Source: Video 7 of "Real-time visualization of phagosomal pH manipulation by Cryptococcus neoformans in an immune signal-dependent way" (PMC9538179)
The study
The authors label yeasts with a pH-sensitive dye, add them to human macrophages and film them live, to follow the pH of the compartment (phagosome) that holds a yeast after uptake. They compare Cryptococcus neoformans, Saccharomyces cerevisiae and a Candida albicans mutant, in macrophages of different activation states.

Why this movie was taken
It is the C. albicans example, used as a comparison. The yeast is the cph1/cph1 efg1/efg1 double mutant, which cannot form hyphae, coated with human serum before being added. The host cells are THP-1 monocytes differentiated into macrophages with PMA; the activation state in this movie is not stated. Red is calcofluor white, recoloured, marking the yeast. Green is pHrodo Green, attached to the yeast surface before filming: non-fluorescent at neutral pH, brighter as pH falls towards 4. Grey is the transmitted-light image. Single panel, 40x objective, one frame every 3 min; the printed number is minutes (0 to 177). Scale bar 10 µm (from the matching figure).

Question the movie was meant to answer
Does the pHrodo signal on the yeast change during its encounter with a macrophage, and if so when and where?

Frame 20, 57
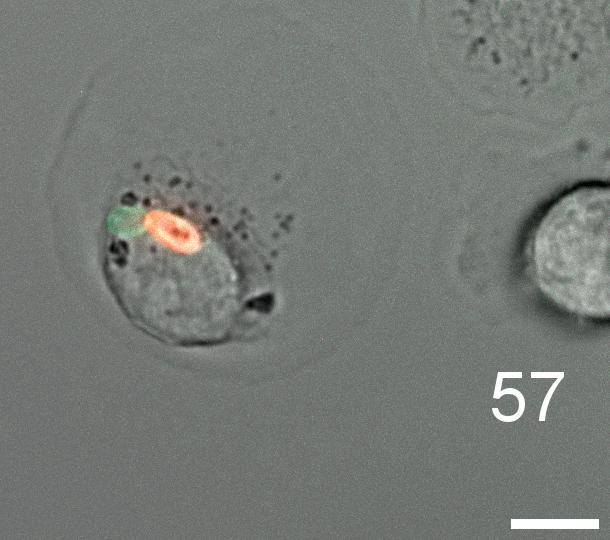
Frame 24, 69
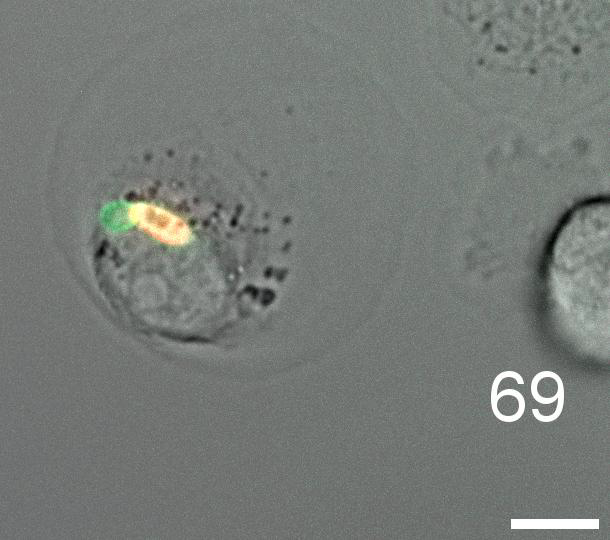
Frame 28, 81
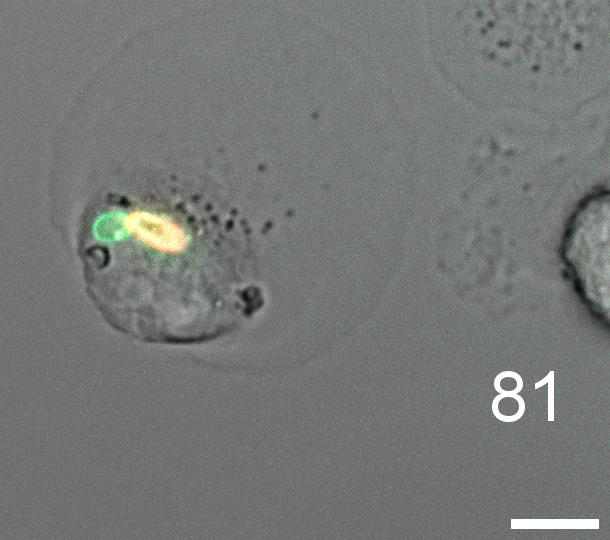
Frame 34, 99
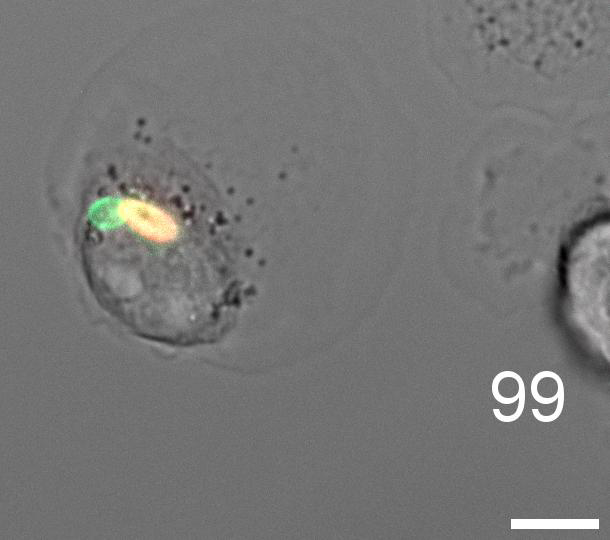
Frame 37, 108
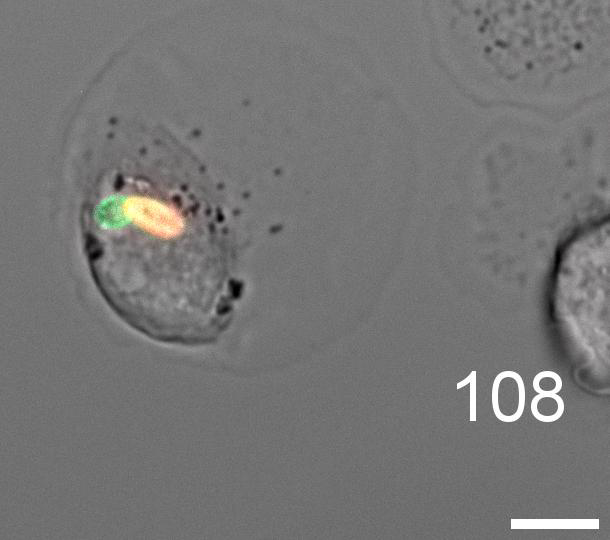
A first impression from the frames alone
Newly made bud wall carries strong pHrodo signal although the dye was attached before most of the bud existed. Seen: the bud enlarges from about 1.5 µm to over 4 µm with weak calcofluor, yet from 54 min its pHrodo rises in step with the mother's and later shows a rim (about 78–99 min) and a bright outer crescent (from about 138 min). Established: pre-attached surface dye should be diluted on new wall, as calcofluor appears to be. Inference: pHrodo-bearing wall or serum proteins may be shed by the mother and rebind the bud, or a thin layer of phagosomal fluid around it may hold shed dye. If so, pHrodo would report the whole lumen rather than the original wall, and could pass to daughters. Alternatives are inherited dye from internal pools, calcofluor and pHrodo labelling the young bud unequally, or bud autofluorescence (less likely given the synchronous rise).

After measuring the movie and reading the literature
New yeast bud glows with pre-attached acid dye
In one filmed cell, a Candida bud that grew mostly after filming began, and so after the yeast was coated with an acid-sensing dye, lit up together with its mother inside a macrophage and became about as bright as her; how the dye signal reached the new surface was not tested.

The count is one bud, in one yeast, in one movie. The tests that would settle the mechanism (buds grown after labelling and acidified without macrophages; labelled-unlabelled pairs in one phagosome; unstained buds) are not in this paper and cannot be run on it.

What is seen: a serum-coated, hypha-defective C. albicans yeast with a small bud is taken up by a THP-1 macrophage. The bud is about 1.4 µm wide at the first frame and about 3.9 µm at 54 min (scale). Since pHrodo was attached before filming, roughly 85% of that surface was built after labelling. Mother and bud begin to brighten in the same two frames (51-54 min) and rise together, well above glare at the mother's opposite end. The bud starts slightly dimmer and ends about equal to her. This is relative: both fade later, the mother more, and clipping makes late ratios approximate. The bud is evenly filled at first and rim-weighted from 63 min, but less so than a pure shell would be. Medium green jumps during the movie; the result holds where it is zero.

A second green, calcofluor-poor body appears near the mother-bud junction at about 126-138 min and roughly doubles in area by 177 min without losing mean signal, though dimmer than the first bud. It is probably a second bud; a phagosome blister is possible.

Why it matters: an amine-bound wall dye should be scarce on new wall. In the nearest paper opened, CFSE on the C. glabrata wall leaves daughters dim (PMC5964189). What is left as new is a bud that is not dimmer for pHrodo inside a phagosome.

What is inferred: dye-bearing material leaves the mother and fills a thin layer around the bud or sticks to its wall. Uninfected neighbours gain no green, which argues against dye from the medium. Several results restrain the idea. In Video 5 an already stained Cryptococcus pair stays unequal for over two hours. Dye escape into this macrophage is not measurable in the cleanest frames. In the paper's buffer control a small C. albicans cell is nearly calcofluor-negative yet pHrodo-positive, so weak calcofluor is no dilution gauge. Transfer through the yeast itself remains open.

The paper prints the green bud in Figure 1G without comment. Five searches found no report of the effect. Its value is mainly methodological.

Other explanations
1. Dye reaches the bud from the mother without the phagosome, by wall or periplasm spread, an internal reactive pool or secretion (0.27). For: not excluded by any control; heavy labelling, 30 min at 0.5 mg/mL; even fill at onset and substantial core signal. Against: CFSE daughters are dim; later rim.
2. The tiny bud was labelled far more strongly than the mother and kept enough after expansion (0.12). For: Supplementary Fig 1D has a small Ca cell with very dim calcofluor but clear pHrodo at pH 5 in buffer, so weak calcofluor does not prove dilution. Against: about 8-fold surface growth; cannot explain the second body if that is a bud.
3. Residual reactive or protein-bound dye in the medium labelled the growing bud before closure (0.12). For: about 36-45 min of growth in medium after one (main text) or two (Text S1) washes. Against: uninfected neighbours gain no green; the second body arises inside.
4. Autofluorescence or mother glare (0.11). For: no unlabelled control. Against: no clear bud green before 51 min, onset tied to the mother, far-end glare much lower, a bud rim.
5. For the second body only: a dye-filled phagosome blister rather than a bud (about 0.35). This would still favour dye in the lumen.

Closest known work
Nearest: PMC5964189 (opened at passages): CFSE, also amine-reactive, labels the C. glabrata wall; parents stay bright and daughters dim, used to count division in macrophages. Same: wall-amine label and new bud wall. Differs: opposite outcome, not pH-sensitive, a different Candida, daughters imaged after culture rather than in the phagosome. Left as new: one bud in one phagosome whose pHrodo signal is not dimmer than the mother's.
PMC11050866 (opened at passages): pHrodo Green-labelled C. neoformans in macrophages; notes that replication mixes daughters with mothers; the passages read do not discuss dye on daughters.
PMC4006850 (opened, word search, no match).
PMC9538179: source.
PMC6134096, PMC5588037, PMC9680789: abstracts only; phagosome pH, not label transfer.
Searches in checks found no report of pHrodo passing from labelled yeast to new wall.

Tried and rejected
Display step of medium green (frames 38-46, 55-60): real, but does not create bud signal. Mother halo: rejected as sole cause by the far-end zone. Green clipping: limits late ratios; repeated without clipped pixels. Macrophage-wide dye uptake: neighbours show no rise. Dye escaping into the infected macrophage: about zero in frames 35-37, a few counts over neighbours in frames 39-49, too weak to use as support. Label haze in Videos 1 and 6: near-yeast rings rise, but glare is not separable. Bright outer crescent from 138 min as separate lumen: seen, but wall and lumen layer cannot be resolved. Equalisation in Video 5: not seen. Video 6 small bud: calcofluor-bright and saturated, uninformative.

